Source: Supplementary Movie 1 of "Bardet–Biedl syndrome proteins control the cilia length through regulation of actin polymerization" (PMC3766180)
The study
The authors use primary kidney medullary cells from wild-type mice and from mice lacking Bbs4 or Bbs6, two genes linked to Bardet–Biedl syndrome, a human ciliopathy. They ask what the Bbs proteins do in cell behaviour and in the cytoskeleton.

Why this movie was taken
It is one of a set of three (Movies 1–3) recording the behaviour of living, non-confluent primary renal cells, plated about 12 h before filming. It is a single greyscale transmitted-light panel, with no fluorescent marker and no drug treatment mentioned. The methods give one frame every 10 min and a ×63 objective. No clock, scale bar or genotype label is visible in the frames seen. The genotype is unsure: a figure legend cites Movie 1 for Bbs4-deficient cells, but the file has no descriptive caption, and it could be the wild-type or Bbs6-null member of the set.

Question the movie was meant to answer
How do these cells behave over time when sparsely plated, including their shape, edges, movement, division and attachment to the substrate?

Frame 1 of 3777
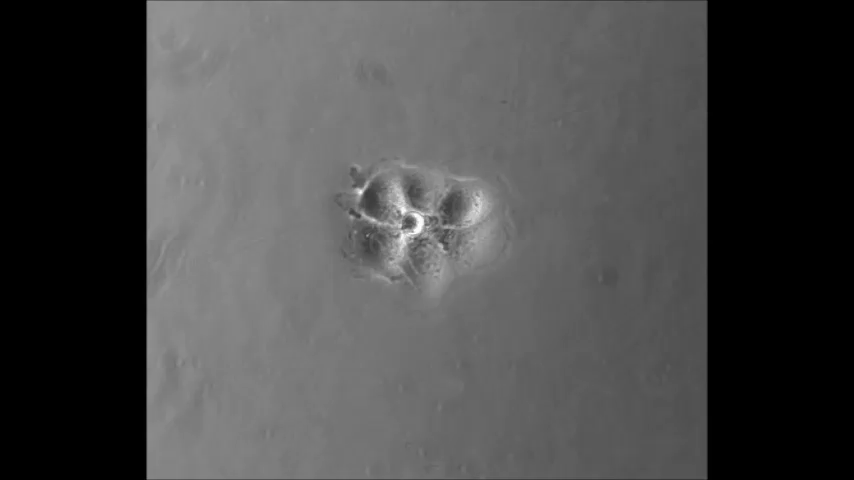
These are primary epithelial cells from the mouse kidney medulla, where they would normally line tubules, joined by cell–cell junctions and anchored to a basement membrane. After sparse plating, such cells typically settle through integrin adhesions and push out thin actin-driven lamellae, while actomyosin tension and cadherin junctions hold neighbours together. Bbs proteins are best known for trafficking to the primary cilium. This experiment asks whether they also shape the cytoskeleton, and so spreading, movement, division and attachment. Cilia cannot be resolved here, and the genotype is uncertain.

About 12 h after plating, roughly six cells have attached as one compact island surrounded by bare substrate. They keep contact along narrow, bright borders that converge near the centre, so cohesion is already established. The cell bodies remain thick and domed, with strong phase-type shading, but the cells on the lower and right-hand sides extend broad, thin, faint skirts, probably lamellae. The opposite margin is more irregular, with small dark protrusions that could be blebs, retracting edge or attached debris. A small, round, highly refractile body sits where the cells meet; it may be a dying or loosely attached cell, and its size makes a mitotic cell less likely. A single frame cannot yet show which edges are advancing.

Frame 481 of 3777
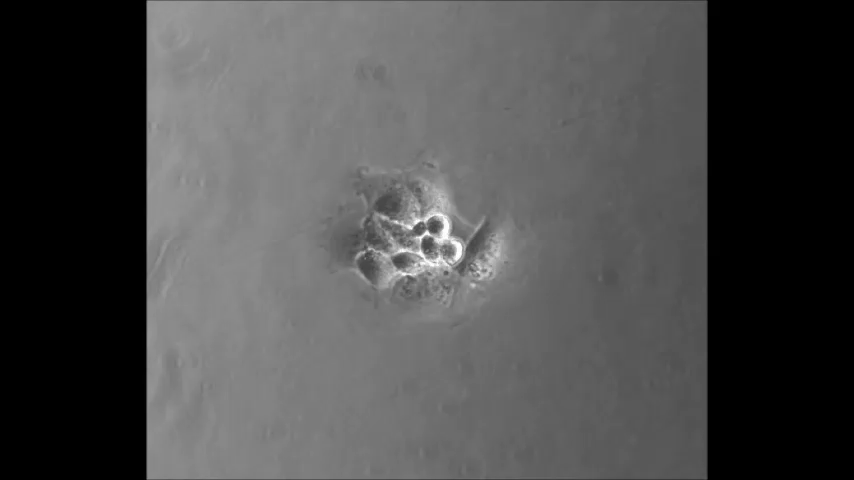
The island is remodelling from within more than it is spreading outward: its cells exchange positions and change shape, its footprint grows by only about a fifth, and the cluster hardly travels. Cadherin contacts are probably being remade under actomyosin tension while edge cells pull on the substrate. A spindle-like process at one corner lengthened and then disappeared, whereas the upper and lower edge cells now form thin, spread sheets. The right-hand cell has drawn partly away, opening a gap bridged by a fine strand.

On the left flank, one large cell contracted into a tall dome with a straight, steep edge, then that edge blebbed, and two compact, bright-rimmed bodies took its place. This order fits mitotic rounding and cleavage, which cells commonly accompany with blebbing, but chromosomes and a furrow are not resolved, so contraction uncovering a hidden neighbour remains possible. A long domed cell on the right likewise gave way to two bodies. Together these probably explain why small paired bodies accumulated late in the interval, although crowding or weak attachment could contribute. The original central round body lost its halo as a broader cell occupied that place, so it may have been a viable cell that flattened.

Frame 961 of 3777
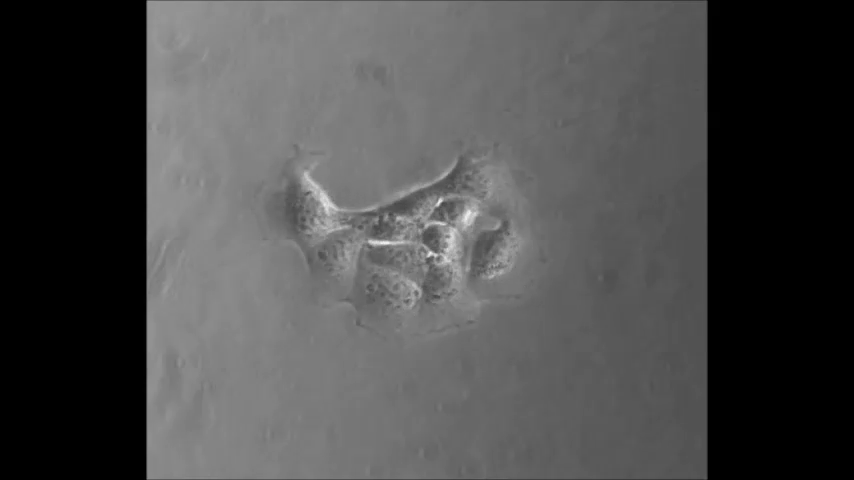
The island has shifted from internal rearrangement to outward spreading, its footprint growing by about half, though its free edge is strongly contractile in places. The paired bodies first lost their bright rims and broadened into flatter, granular cells wedged among their neighbours. They were therefore mostly viable cells re-adhering, which weakens the dying-fragment reading and fits daughters respreading after division. One small round body shrank to granules at a junction and may have been debris.

The upper edge cell later probably divides. It withdrew its lamella to a straight, taut border, drew up into a thick, bright-rimmed lens, and by the next image, about 10 min later, two bright-rimmed bodies lay on either side of a deep cleft. Chromosomes are unresolved, and a contracted hidden neighbour is not excluded. The two bodies then flattened apart, one onto the left corner cell and the other along the upper margin, and the cleft between them settled into a smooth concave arc between two anchored corners. Such arcs typically form where actomyosin tension pulls a poorly adhered edge between strong integrin attachments.

The lower cells kept a broad, thin lamella. The right-hand cell came back against the island, so its earlier separation was not a lasting loss of cohesion.

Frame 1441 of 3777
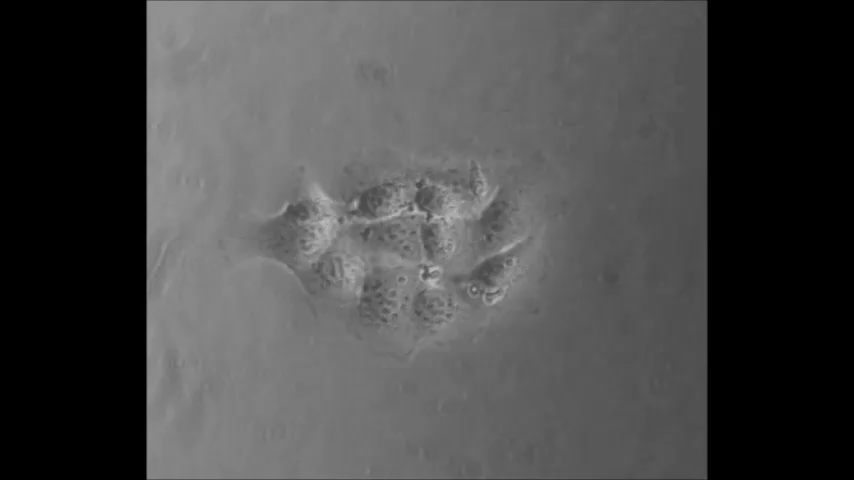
The island has relaxed its contracted free edge and spread into a flatter, more evenly spaced sheet. The concave upper arc first shallowed as its left anchoring tip withdrew, then gave way to a broad, thin lamella. Actin-driven protrusion and new integrin adhesions probably overcame cable tension there, so the arc was a reversible state. The small central cells brightened into rounded domes early on, then lost most of their rims and flattened, now meeting along straighter borders: respreading continues without loss of cohesion.

The left corner cell protrudes outward between inward-curving edges, and two domed bodies now lie where one was evident. The second is probably the cell that flattened onto this corner after the upper edge cell split, now becoming visible beside it; no new rounding or cleavage is visible.

Refractile, ring-like bodies gathered on the right-hand cell, perhaps vacuoles, blebs or attached fragments; the cell stays spread, so death is not established. The slender rod at the upper right corner appeared just after an object of the same shape drifted past, so it is probably a settled fragment rather than a protrusion.

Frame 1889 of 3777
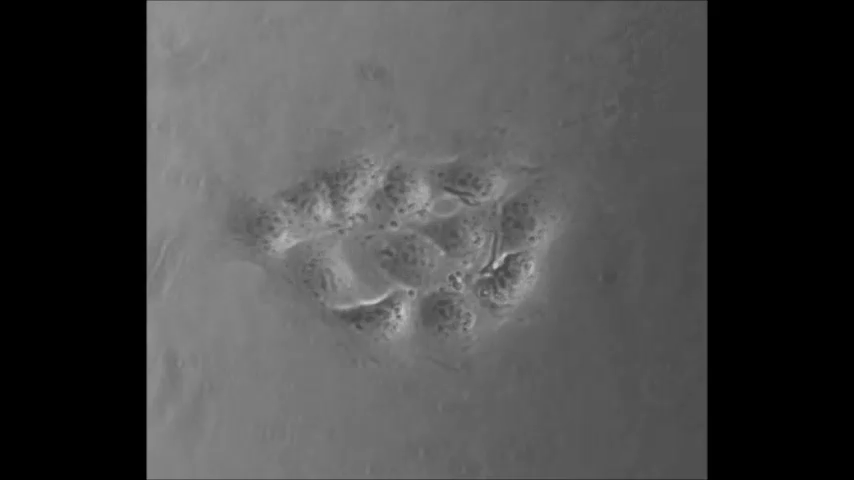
The island is becoming more cohesive by remodelling its junctions and closing gaps, with little change in apparent cell number and no visible division. The straight, bright border between the upper and central rows broke into scattered granules and faded while the cells stayed together, so those contacts probably lost tension or flattened. The left corner cells first stretched outward, then were drawn back into a broad row with the upper cells, erasing the earlier notch.

As the upper-right cells moved apart, a smooth space opened between them; it rounded into a bright-rimmed oval and then shrank. This suggests a small hole being sealed by lamellae or a contractile actin ring, though a thin cell region or vacuole is possible. A new steep edge formed late on a lower cell, showing that tension is shifting locally.

The right-hand cell keeps its ring-like bodies and gains dark, angular ridges, but these are not ruffles: a bent, free-floating fragment drifted in beside the cell, stuck to it and was carried along. The slender rod on the upper-right cell also persists as a dark, sharp body while the cell beneath it broadens, as expected of an attached fragment. Both cells stay spread, so the contact is not visibly harmful.

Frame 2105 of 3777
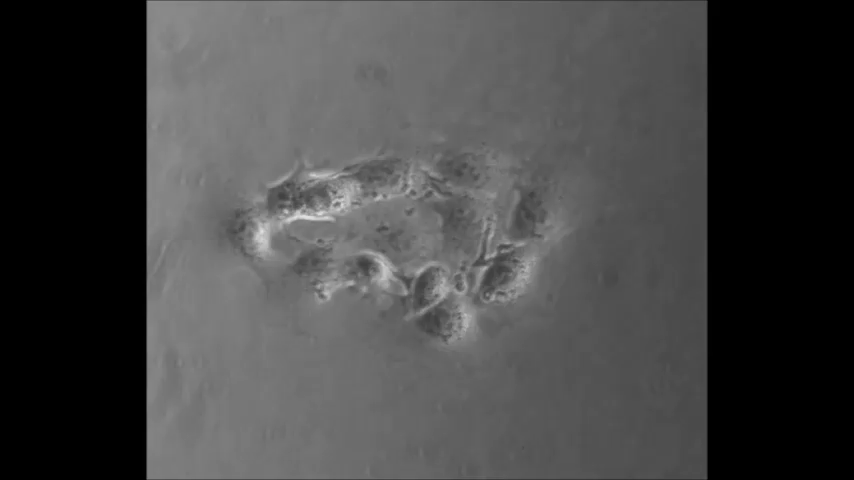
A lower edge cell appears to divide, repeating the sequence seen earlier in the upper edge cell. It withdrew its thin free lamella, drew up into a thick, bright-rimmed lens still tethered at both ends, and within about 10 min was replaced by two compact bodies pressed together. That order fits mitotic rounding and actomyosin-ring cleavage, although chromosomes and a furrow are not resolved; contraction beside a hidden neighbour remains possible. The pair then lost much of their rims and moved apart, one staying compact beside the left-hand neighbour, the other settling against the lower cell, with a tapered process between them. Probably these are daughters rebuilding adhesions while staying in the epithelium.

The upper-left row later contracted: its outer lamella pulled back and steep, bright edges formed on both sides, so the border that had faded is tensed again. The central cell meanwhile stayed broad and very thin, perhaps stretched between the contracting margins. The small oval gap vanished early, which supports sealing.

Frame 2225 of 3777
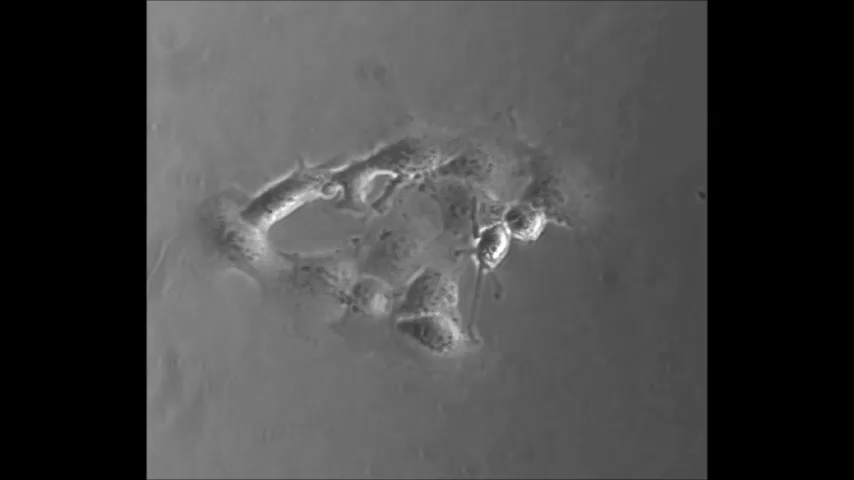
Another probable division takes place, now in the right-hand edge cell, and it is easier to follow than the last. The cell narrowed into a bright-rimmed spindle, then let go of the lower cells and shortened into a thick lens. Long, straight strands stayed behind, reaching to where its lower end had been anchored. These are probably retraction fibres, the integrin-anchored tethers that commonly hold rounding mitotic cells. About 10 min later two compact, refractile bodies lay end to end in its place, with the upper-right neighbour still spread beside them, which fits cytokinesis. Chromosomes and the furrow are unresolved, so a contracted hidden neighbour is not excluded.

Meanwhile the upper-left row drew into a taut, narrow cord, and a smooth-edged oval space opened between it and the central cell, probably a new gap pulled open by actomyosin tension, though a very thin lamella could look similar. Later, a curled, bright edge formed farther along the row. The ring of cells around that space remains joined, while the left corner cell spreads outward.

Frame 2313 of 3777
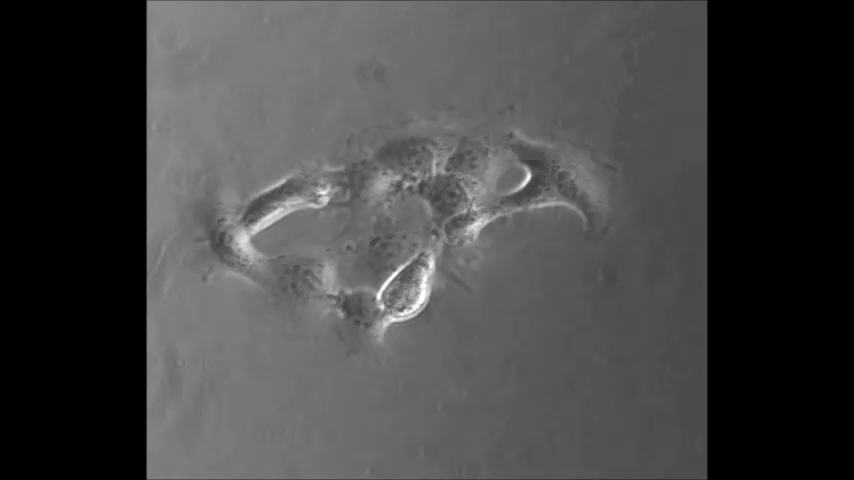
The right-hand pair leaves its rounded state and respreads in opposite directions, which supports the division reading, though cell overlap prevents a secure count. One body lost its bright rim and flattened against the inner cells. The other drew out into the upper-right cell region, where a broad crescent now extends outward with a smooth concave lower edge, probably held taut by actomyosin between anchored ends. A narrow bright-edged notch between this crescent and the island then widened into a rounded space, so spreading outward is also straining the contacts behind it. The long retraction fibres faded.

The two lower cells meanwhile drew together into one thick, bright-rimmed teardrop, releasing their outer anchorage and leaving short fibres. One cell may be sliding over the other; fusion or pre-mitotic rounding cannot be judged. Along the upper-left row, the connection thinned to fine strands but held, and the large oval space persists. The neighbouring curled edge flattened as the upper cells spread.

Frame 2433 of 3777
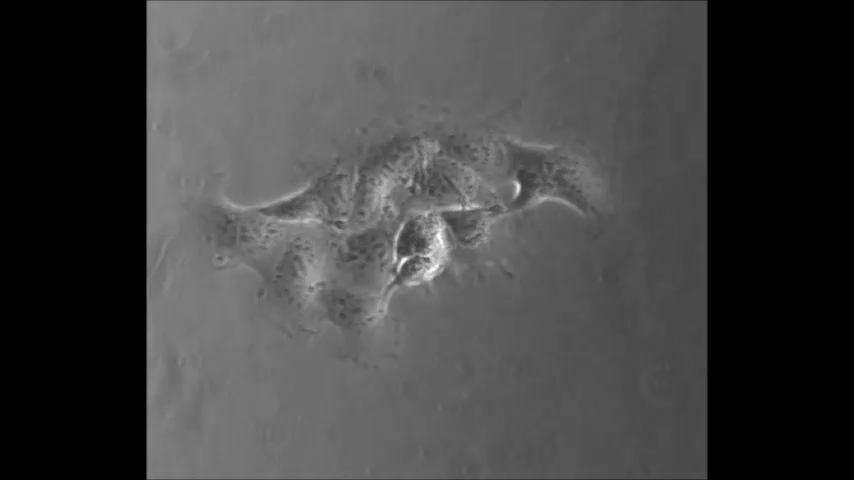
The lower teardrop cell now gives the clearest division so far, favouring pre-mitotic rounding over fusion in my last note. The rounded body separated from a flatter neighbour beside it, then was pinched into two bright-rimmed lobes joined at a narrow waist, as expected when an actomyosin ring constricts. Chromosomes remain unresolved. The two bodies then pressed back together and began to lose their rims, the upper one broadening sooner. They stay tethered to the lower cell by a tapered strand, so the probable daughters are re-adhering inside the island.

Around them, tension eases and gaps close. The taut upper-left cord flattened and widened, and the large oval space narrowed gradually until thin, granular cytoplasm filled it, probably by lamellae advancing from both sides. The notch behind the right-hand crescent also shrank, so that contact was strained but not lost. The lower-left cells pushed out a thin lamella, while a straight, bright border formed above the dividing pair, showing that tension persists there.

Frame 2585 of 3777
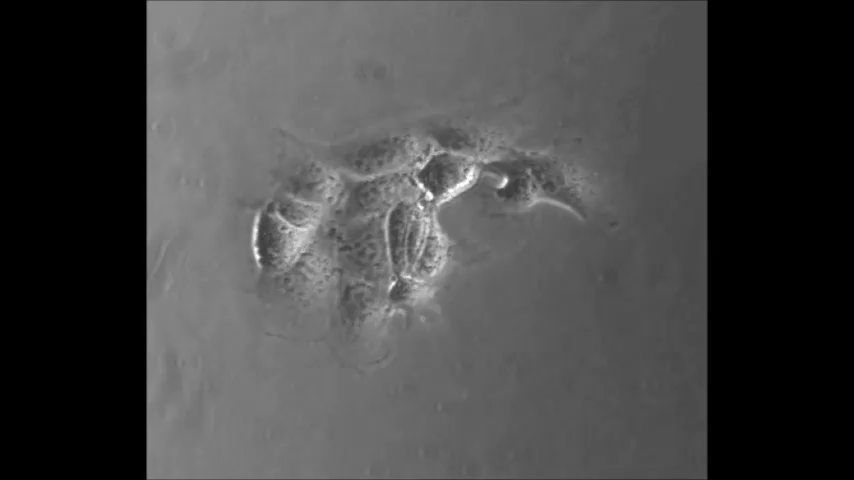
The island pulls inward again, now mainly by compacting cells against one another. The probable daughters do not flatten as I expected, but they stay separate bodies, which supports the division. The upper one stayed thick, became a bright-rimmed oval, then was drawn out into a narrow profile between the flatter cell on one side and its right-hand neighbour on the other. These side-by-side cells give the parallel, bright borders, so the borders mark squeezed neighbours rather than membrane folds. The smaller, lower daughter remained compact at the lower pole of the group. Overlap still makes identities uncertain. The right-hand neighbour first released its outer edge, leaving temporary retraction fibres, then packed against them.

Later, the upper-central cell contracted into a steep, bright-rimmed polygon, and open substrate now separates the lower cluster from the right-hand crescent, which stays joined only along the upper margin. Actomyosin tension has probably outcompeted adhesion there. The left corner cell likewise lost its pointed anchor and shortened, finally forming a thick outer edge. The lower-left cells keep a thin lamella, so contraction remains local.

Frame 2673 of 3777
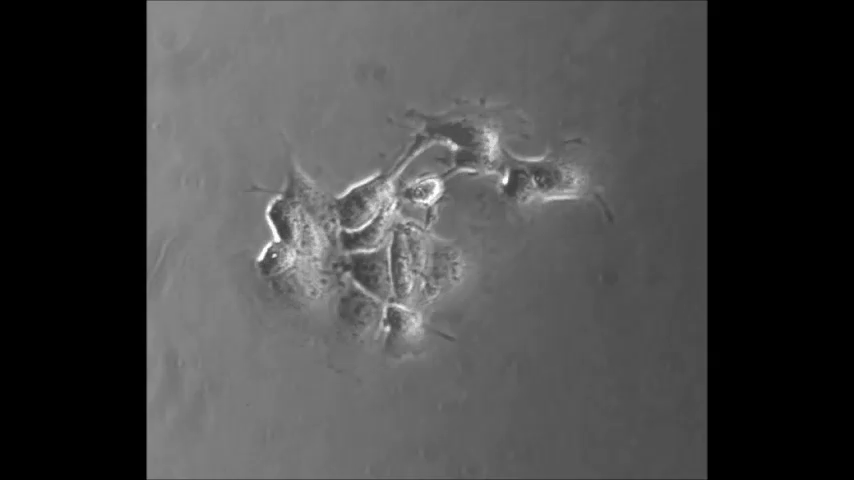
Contraction now spreads along the upper row, pulling its cells into separate compact bodies that stay tied together by thin tethers. The upper-left cell first drew up into a thick bar with a straight, bright outer edge, then shortened toward the lower cells, leaving a long, narrow bridge to the upper-central cells and a widening gap beneath it. Actomyosin tension probably stretched this contact faster than the junction could give way, so cohesion persists through very little membrane.

The polygonal cell shrank to a small, bright-rimmed oval held by fine strands; detachment, early death or pre-mitotic rounding are all possible. The upper and right-hand cells also withdrew outer edges, leaving short spikes that are probably retraction fibres. The left corner's outer edge became notched between two domes, but no cleavage is established.

Below, the narrow cells' parallel borders partly faded as their right-hand neighbour spread outward, and the lowest cell rounded, then began respreading. The lower-left lamella retreated. Contraction and spreading thus remain uncoordinated across the island.

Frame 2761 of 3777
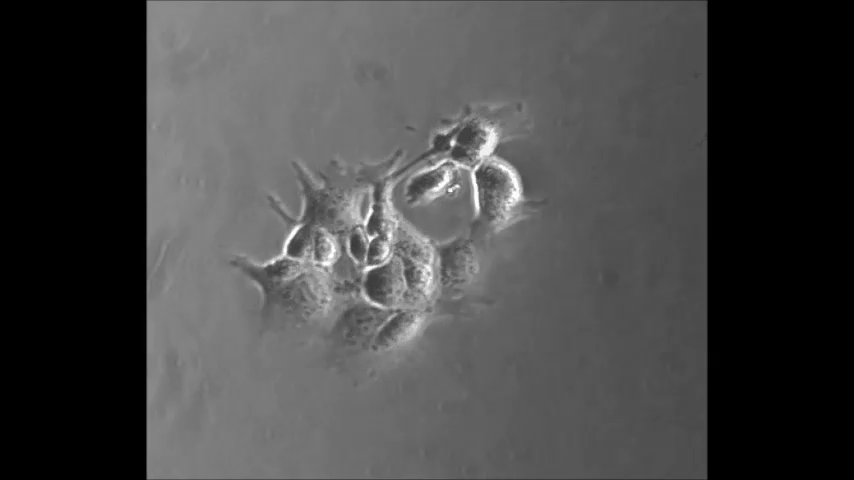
The island regains contact on its right side while the upper row keeps contracting. The right-hand cell first shortened into a wedge with a straight, taut upper edge and a thin lower extension reaching toward the cluster. It then drew up into a thick dome against the upper cells, leaving short retraction fibres outside. Its lower end now appears to meet the lower cells, so cells encircle the bare space that had been open, probably because a new adhesion formed as the cell swung inward.

The upper-left cell narrowed into a column and its bridge thinned to a straight strand, but held. The small oval cell beneath it lengthened and partly respread, making detachment or death less likely; no division is visible. Bright granules beside it may be shed fragments.

The left corner's domed edge gave way to spikes joined by concave arcs, fitting tension between discrete adhesions. Small, bright-rimmed bodies appeared inside the cluster, probably compacted or overlapping cells; division cannot be inferred. The lowest cell flattened against its neighbour.

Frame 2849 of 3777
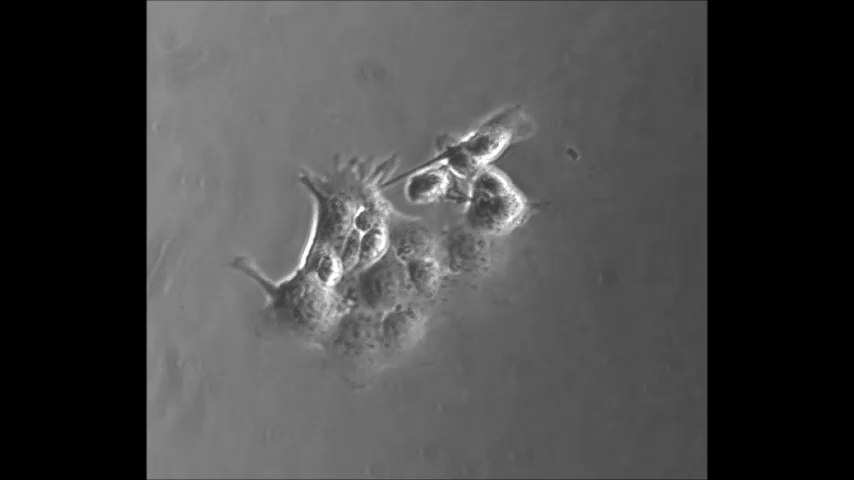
The island now separates into two mechanical states: the lower cells relax and spread, while the upper-right cells stay compact and under tension. In the lower cluster the bright, steep borders fade and the cells become broad, granular and thin, so contractility has probably dropped as adhesions and lamellae expand. The lower cells' lamella also encroaches on the bare space, but the right-hand cell withdraws its lower extension. The contact I thought was newly formed there no longer looks secure.

At the left corner, the spike between the two concave arcs retracts first. The arcs then merge into one long, bright-edged curve between the two remaining anchors, as expected when tension overcomes an intermediate adhesion.

The upper bridge thins further into a straight, dark strand, yet holds. The small oval cell shortens again and gains branched strands to the right-hand cell, possibly remnant tethers or new processes. A rounded bulge appears on the right-hand cell and then blends back; a bleb or overlapping cell is possible, and division is not established.

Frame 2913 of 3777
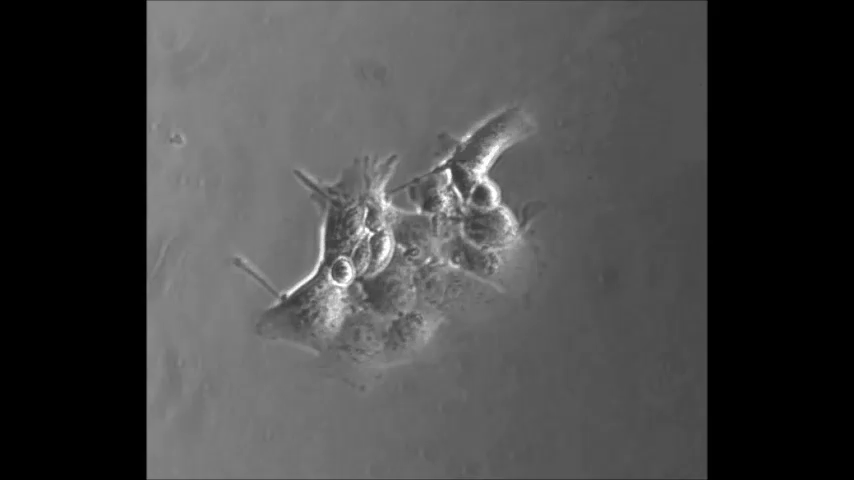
The upper-right cells begin to relax and rejoin the lower sheet, closing most of the bare space between them. The small oval cell changed little at first, then lost its bright rim and flattened until its lower side met the lower cells, which had spread up toward it. The right-hand cell also broadened and now abuts them. Lamellae and new adhesions from both sides probably restored the contact that looked insecure in my last note, leaving only a small gap beneath the bridge, which still holds as a fine strand.

A groove cut across the right-hand cell, and it now shows two unequal bodies: a large granular one below and a small, bright-rimmed sphere above, against the upper cell. The sphere lies on the side away from the earlier outer bulge, so it is not that bulge persisting. Two cells had come together in this crescent earlier, so a compacted second cell is the simplest reading; a large bleb or an unequal division cannot be excluded.

The upper cell stretched outward into a smooth column. At the left corner, the cell spread beneath its lower spike, now a thin rod, while the arc straightened into two segments, suggesting tension was redistributed there.

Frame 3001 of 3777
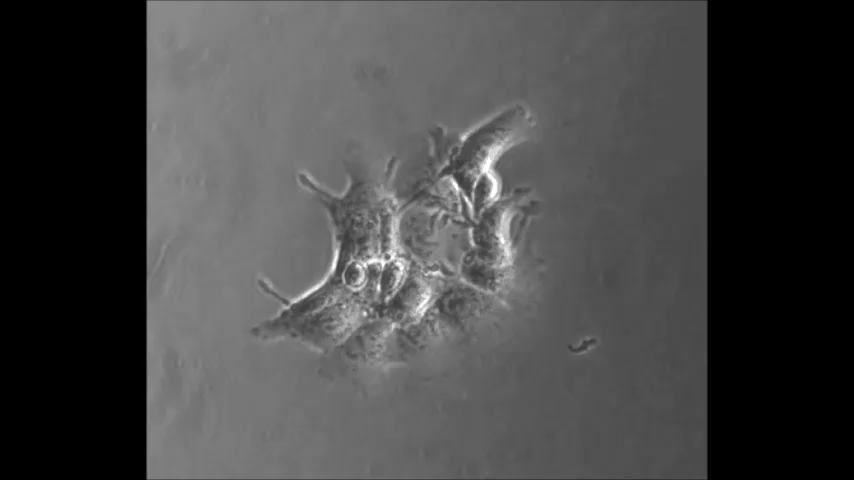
The island tightens again. Its cells draw into two thicker groups, left and right, with only a thin region between them. The small oval cell under the bridge kept flattening until it lost its outline, leaving granular cytoplasm and branched dark strands. A smooth space then appeared between this region and the right-hand cell. It could be a very thin lamella or re-exposed substrate, so the seal I described is not secure. The bridge still holds, but has become thicker and irregular.

The right-hand cell first formed steep lower edges, then narrowed into a column and left processes outside, probably retraction fibres. The small sphere was squeezed into a persistent lens between its neighbours, which favours a compressed cell over a bleb; its origin remains unknown.

On the left, the upper cells lengthened while the compact bodies below lined up beneath a bright transverse border, probably a tensed junction. The lower cells thickened alongside. The upper tuft was reduced to two spikes joined by a concave edge, suggesting that intermediate adhesions were lost.

